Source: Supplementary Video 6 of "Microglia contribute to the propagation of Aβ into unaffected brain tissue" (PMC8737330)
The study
The authors use 5xFAD mice, a transgenic model of Alzheimer's disease that develops amyloid beta (Aβ) plaques, and combine neuron grafts, altered microglia and in vivo imaging to study the relation between microglia and Aβ deposits.

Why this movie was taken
It belongs to two-photon imaging of the cortex of living, anaesthetised mice (7-10 months old) through a cranial window after a laser-induced focal tissue injury. Green is GFP in microglia (Cx3cr1-GFP); red is Thiazine Red, applied to the exposed cortex to stain Aβ; overlap looks orange or yellow. The caption does not give the genotype; from the text it is most likely Irf8+/+/Cx3cr1+/-/5xFAD (normal Irf8). Single merged panel. The asterisk most likely marks the laser lesion, as in the related figure; the white arrow is the authors' pointer and is not explained. The printed clock runs from 0 to 400 min over 21 frames (about 20 min apart if evenly spaced). Scale bar 20 µm.

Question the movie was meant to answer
What do microglia and the Aβ signal do in the hours after a nearby laser lesion?

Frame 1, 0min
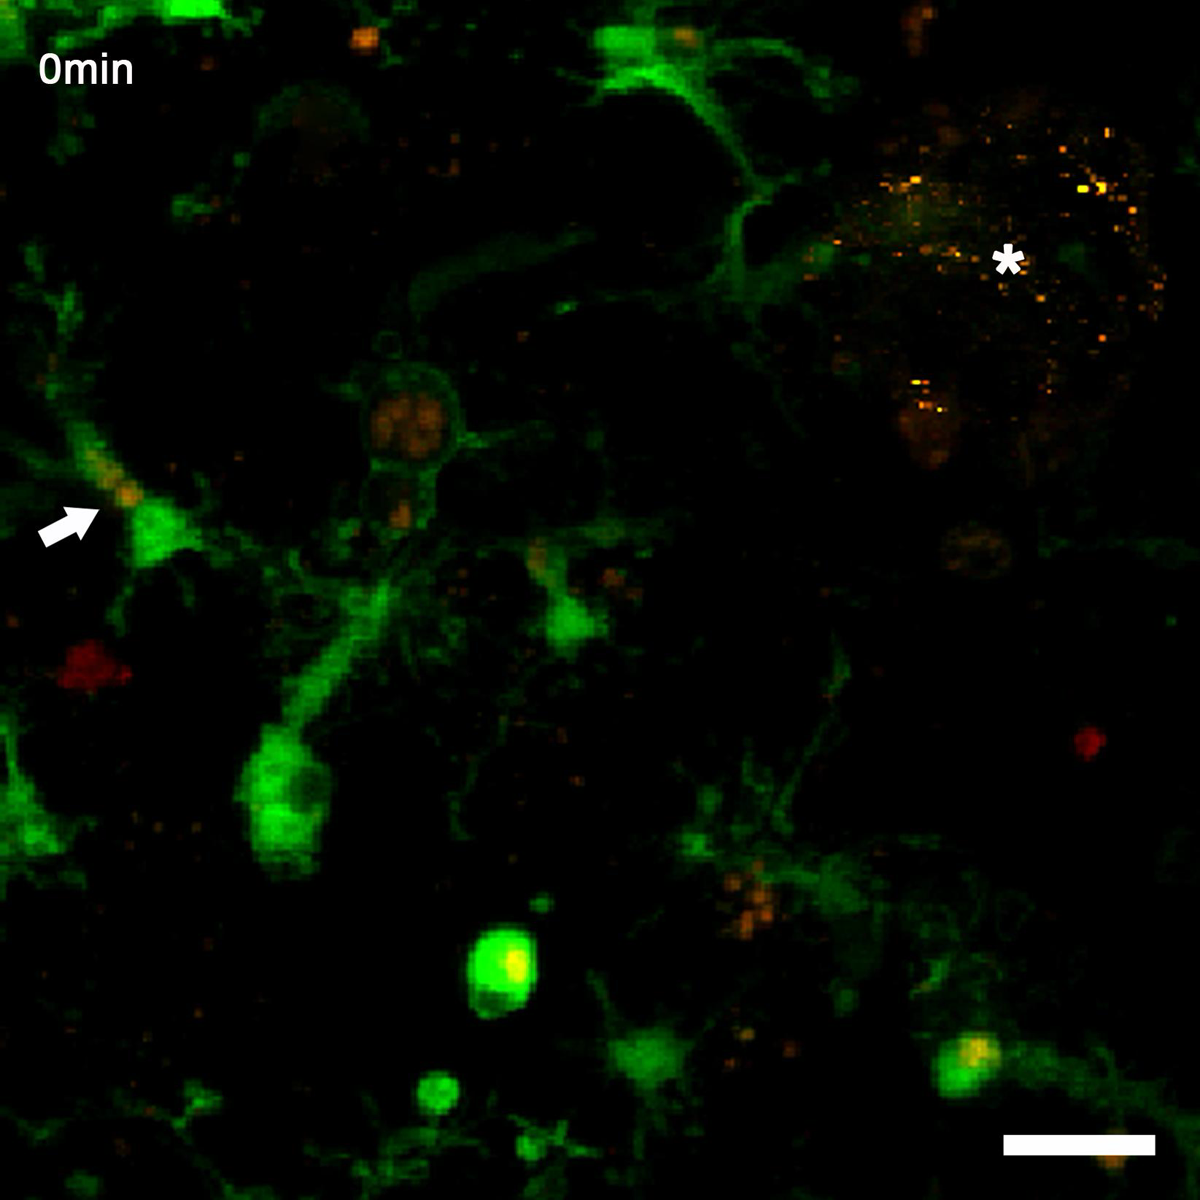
Microglia, the brain's resident macrophages, are being watched in living 5xFAD cortex, where Aβ accumulates outside cells and they can engulf it. In healthy cortex their somata mostly stay put while fine processes survey the tissue. From other work, ATP and related nucleotides leaking from damaged cells draw those processes in through P2Y12 within minutes, whereas whole-cell migration takes hours. The experiment asks what happens to Aβ-laden microglia, and to the Aβ they hold, when a lesion gives them a reason to move.

At the start of the clock, the lesion is probably the speckled zone about 40 µm wide, whose glints may be autofluorescence from burned tissue rather than Aβ. Microglia have not sealed it off, although one neighbour extends a thick, branching process to its edge. Farther away, a cell has put out a single stout trunk ending in a spray of fine branches, a polarised shape that may already be a response. Several microglia appear to carry Thiazine Red-positive material: the arrowed one has inclusions at the base of its main process, and rounded cells hold some in their bodies.

Not all of this signal need be Aβ. Two deposits free of microglia emit almost only in the Thiazine Red channel, as stained amyloid should. The material inside a GFP-positive ring, and a nearby granule cluster, also emit about half as strongly in the GFP channel, which favours lipofuscin, a broad-spectrum lysosomal pigment [PMC10624656]. The ring could therefore be membrane around an ageing neuron rather than a phagocytic cup. The arrowed cell's own GFP hides this test for its inclusions.

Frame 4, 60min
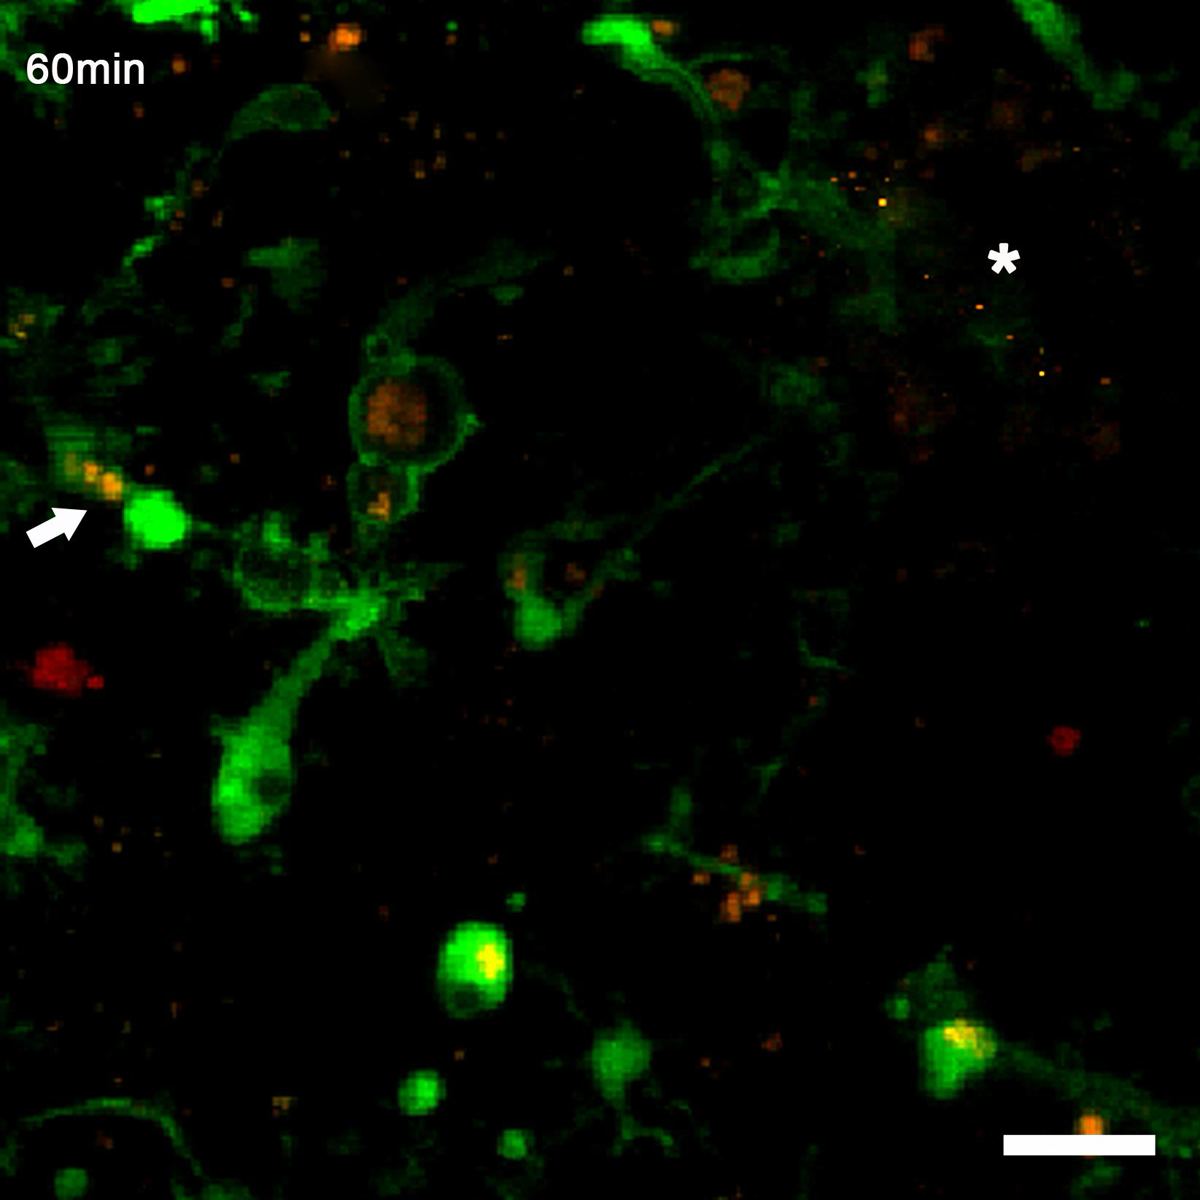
Microglia answer the lesion with their processes first, while their cell bodies stay nearly in place. By 20 min branches from several neighbours converge on the damage. By 60 min the nearest cell's process has spread into a broad GFP-positive veil at the lesion edge, and a more distant microglion keeps a thin branch, roughly 40 µm long, aimed toward it. This fits nucleotide-guided outgrowth, though no sealed barrier appears in this plane. The lesion's speckle fades, probably through bleaching or a focal shift, so it says little about Aβ removal.

The single-trunk cell does not advance. By 40 min its branch spray has become a nearly complete ring about 12 µm across around something without Thiazine Red, perhaps a neuronal body or dying cell, and the ring is still there at 60 min. The arrowed microglion withdraws fine branches and rounds up, possibly preparing to move; its soma shifts at most a few micrometres, and its inclusions remain in the adjoining process. The free deposits persist.

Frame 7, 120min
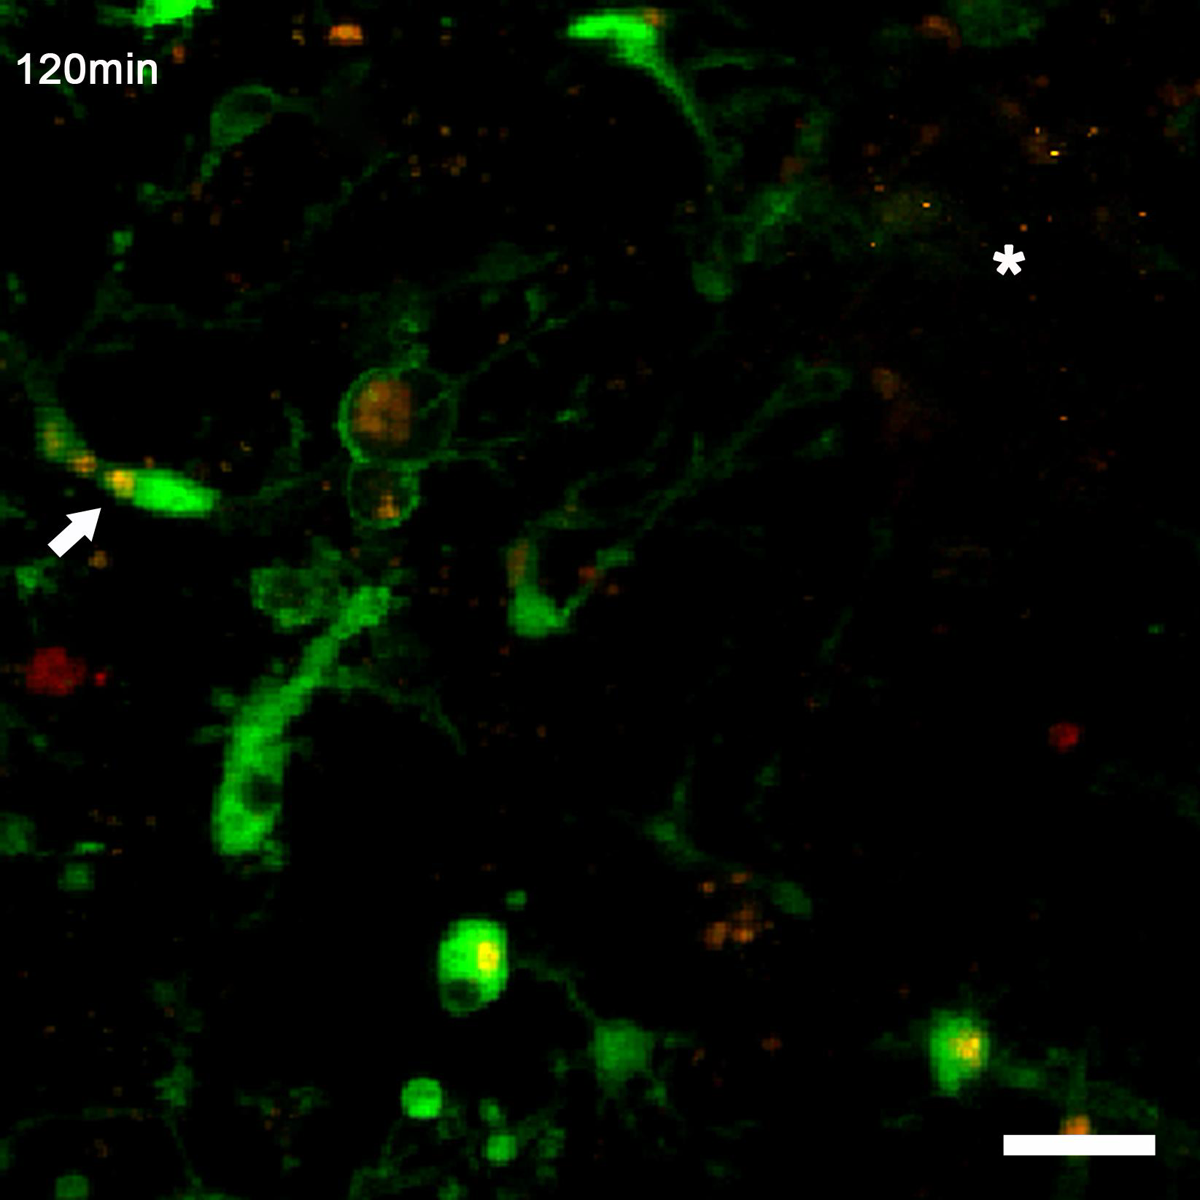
The arrowed microglion appears to be changing from process extension to whole-cell movement. Its rounded body stretches into a spindle by 80 min, with a thin process ahead, and by 120 min its centre has moved about 4 µm relative to the nearby free deposit. Actomyosin contraction probably pushes the soma forward behind its leading process. The Thiazine Red-positive inclusions trail it: the closest now abuts the soma's rear and the others are strung along the process behind. This suggests the cell may carry its load, though that is not yet shown.

The V-shaped microglion strengthens its lesion-directed branch, which now ends in a small bulb, but its soma stays put. The GFP-positive veil has thinned, so the lesion remains unsealed in this plane. The single-trunk cell thickens its trunk without advancing, while its ring tightens from about 12 to 9 µm across, as if closing on what it surrounds.

The larger ring has neither shrunk nor visibly digested its off-centre contents; it could instead be microglial membrane wrapping a neuron containing lipofuscin.

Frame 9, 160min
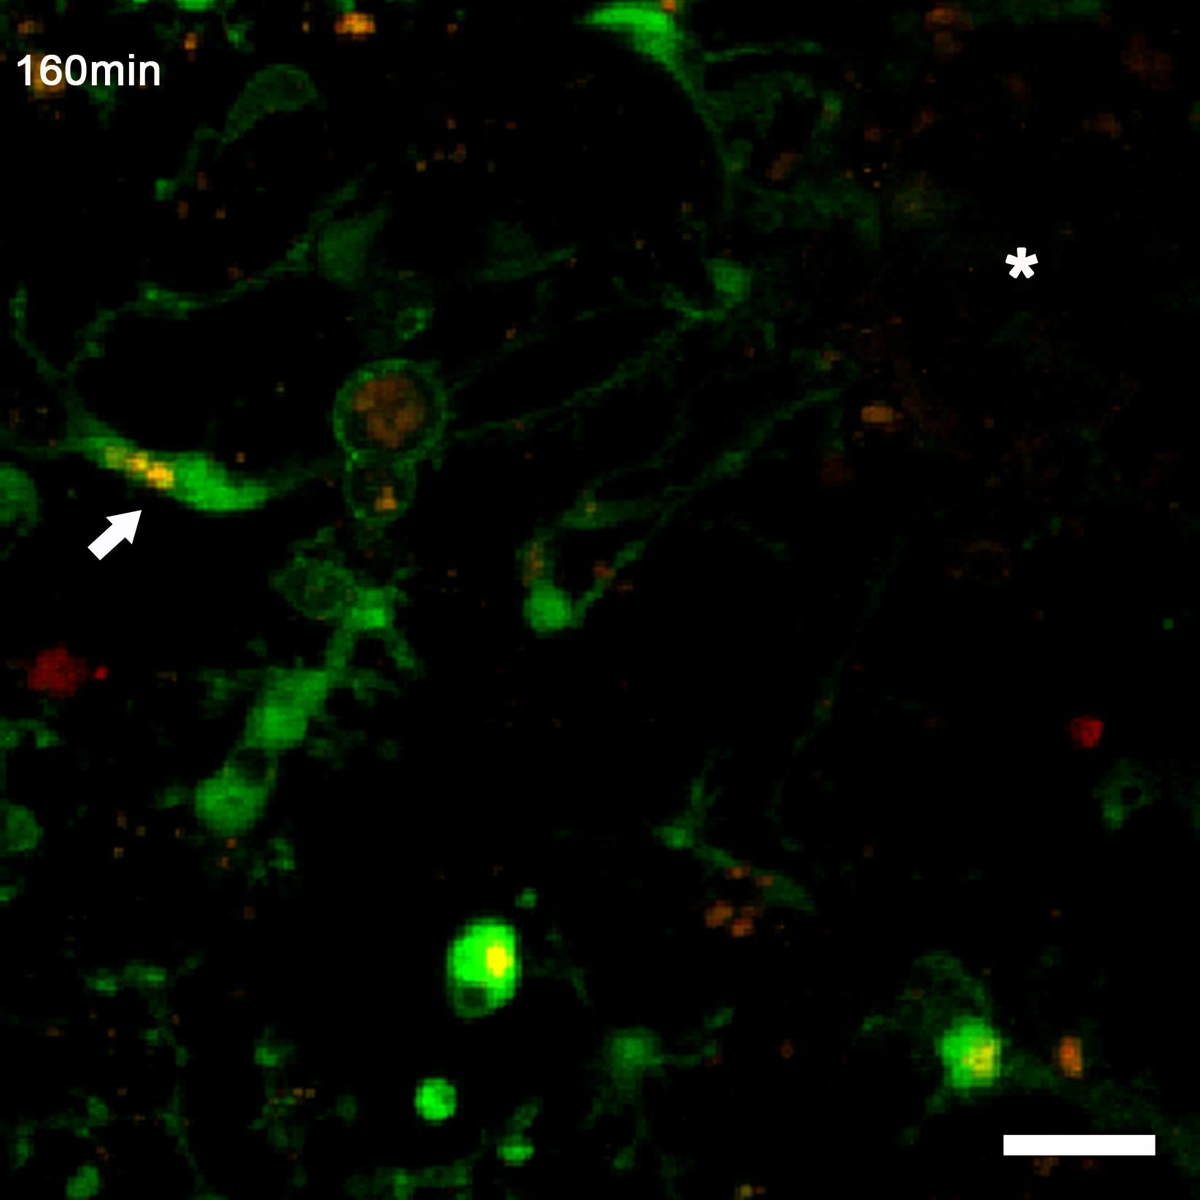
The arrowed microglion is now hauling its Thiazine Red-positive load with it. Between 120 and 160 min its soma advances steadily by about 5 µm relative to the nearby free deposit, and the inclusions follow by a similar distance. Free Aβ would have been left behind, so this favours material held inside the cell, probably in phagosomes or lysosomes, though lipofuscin would travel the same way. The inclusions also bunch closer to the soma, suggesting that the rear is being drawn in as the body moves.

A second body is mobile. A compact particle near a rounded, loaded microglion, seen in both channels, shifts about 11 µm between 120 and 140 min while that cell stays still. No GFP-positive process surrounds it at 140 or 160 min, so it may sit inside an unlabelled cell; two particles at different depths are also possible. Its two-channel emission makes lipofuscin likely.

The single-trunk microglion narrows around its dark vacuole-like space, leaving two lobes joined by thin strands. Its cytoplasm may be shifting along the trunk, but overlapping cells or early division cannot be excluded. Its tip stays at the ring, so this is not yet migration.

Thin processes still reach toward the lesion without sealing it. The rounded cells keep their inclusions in place, so carrying Aβ-like material does not by itself make a microglion move.

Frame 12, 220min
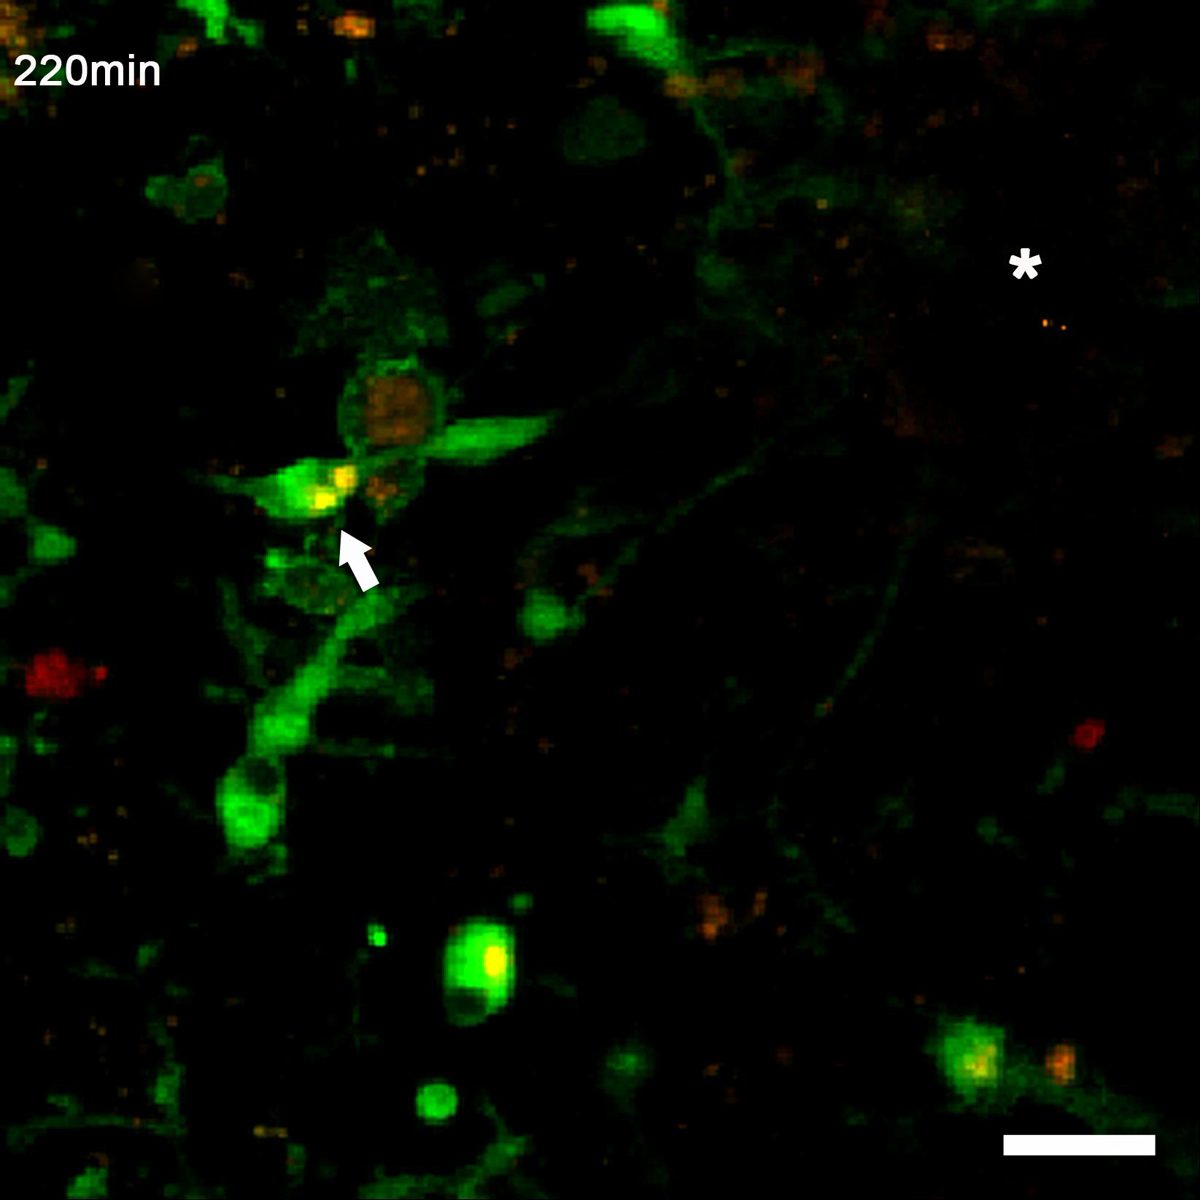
The arrowed microglion has begun full migration toward the lesion, transporting its Thiazine Red-positive load across tissue. In 60 min the inclusions travel about 24 µm and the front lobe about 37 µm, much faster than before, while the free deposits stay put, ruling out tissue drift.

The cell moves like an inchworm. Front and inclusions advance together until 180 min; the front, probably carrying the nucleus, then pushes on past the ringed material while the loaded rear lobe stalls, linked by a thin bridge. At 200 min a thin process continues from the front lobe for about 45 µm to the lesion's edge, a leading process that could both sense the damage and anchor the pull. By 220 min the rear has surged forward about 17 µm and its long trailing branch is gone, consistent with rear contraction and loss of adhesion. Division or two touching cells could also give two lobes, but the shared path favours one stretched cell. The inclusions remain together, with no obvious deposit left along the route, so this is transport rather than release.

From 200 min a broad, granular GFP-positive sheet about 20 µm wide also appears beside the larger ring, either a spreading lamella or a cell entering focus.

The single-trunk cell's lobes still join around its vacuole-like space, making division less likely there. Neighbouring loaded cells remain stationary.

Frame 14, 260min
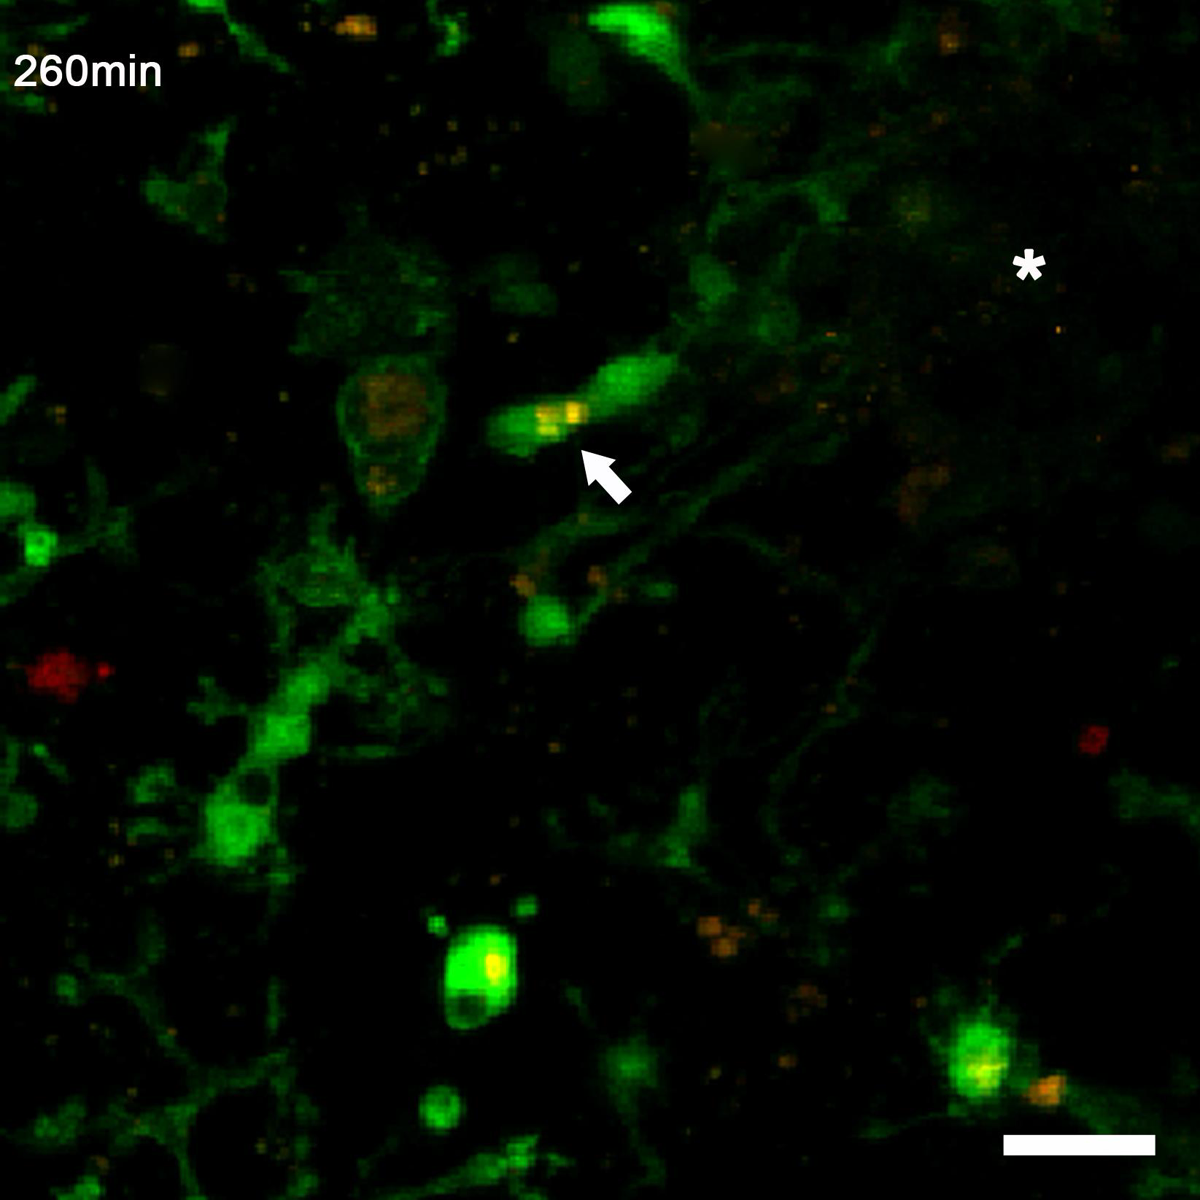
The arrowed microglion is completing its inchworm stride: the loaded rear now outruns the front. Over 40 min the Thiazine Red-positive inclusions advance about 31 µm and the front lobe about 20 µm. The rear first squeezes past the ringed deposits, then closes up behind the front. Rear actomyosin contraction is the likely motor, while thin processes ahead of the front lobe extend toward the lesion and may provide traction. The lobes' convergence and single bridge make division less likely, though two tightly coupled cells cannot be excluded.

The inclusions stay clustered, now near the neck between the lobes, and leave no obvious residue behind. The cell has thus relocated its cargo without visibly releasing or digesting it. Both ringed deposits remain, so it passed them without visibly collecting their contents.

The single-trunk microglion sprouts finer branches and its distal trunk thins, suggesting renewed local surveillance rather than migration. The V-shaped cell still answers with processes alone, and the brightest rounded, loaded cell stays put.

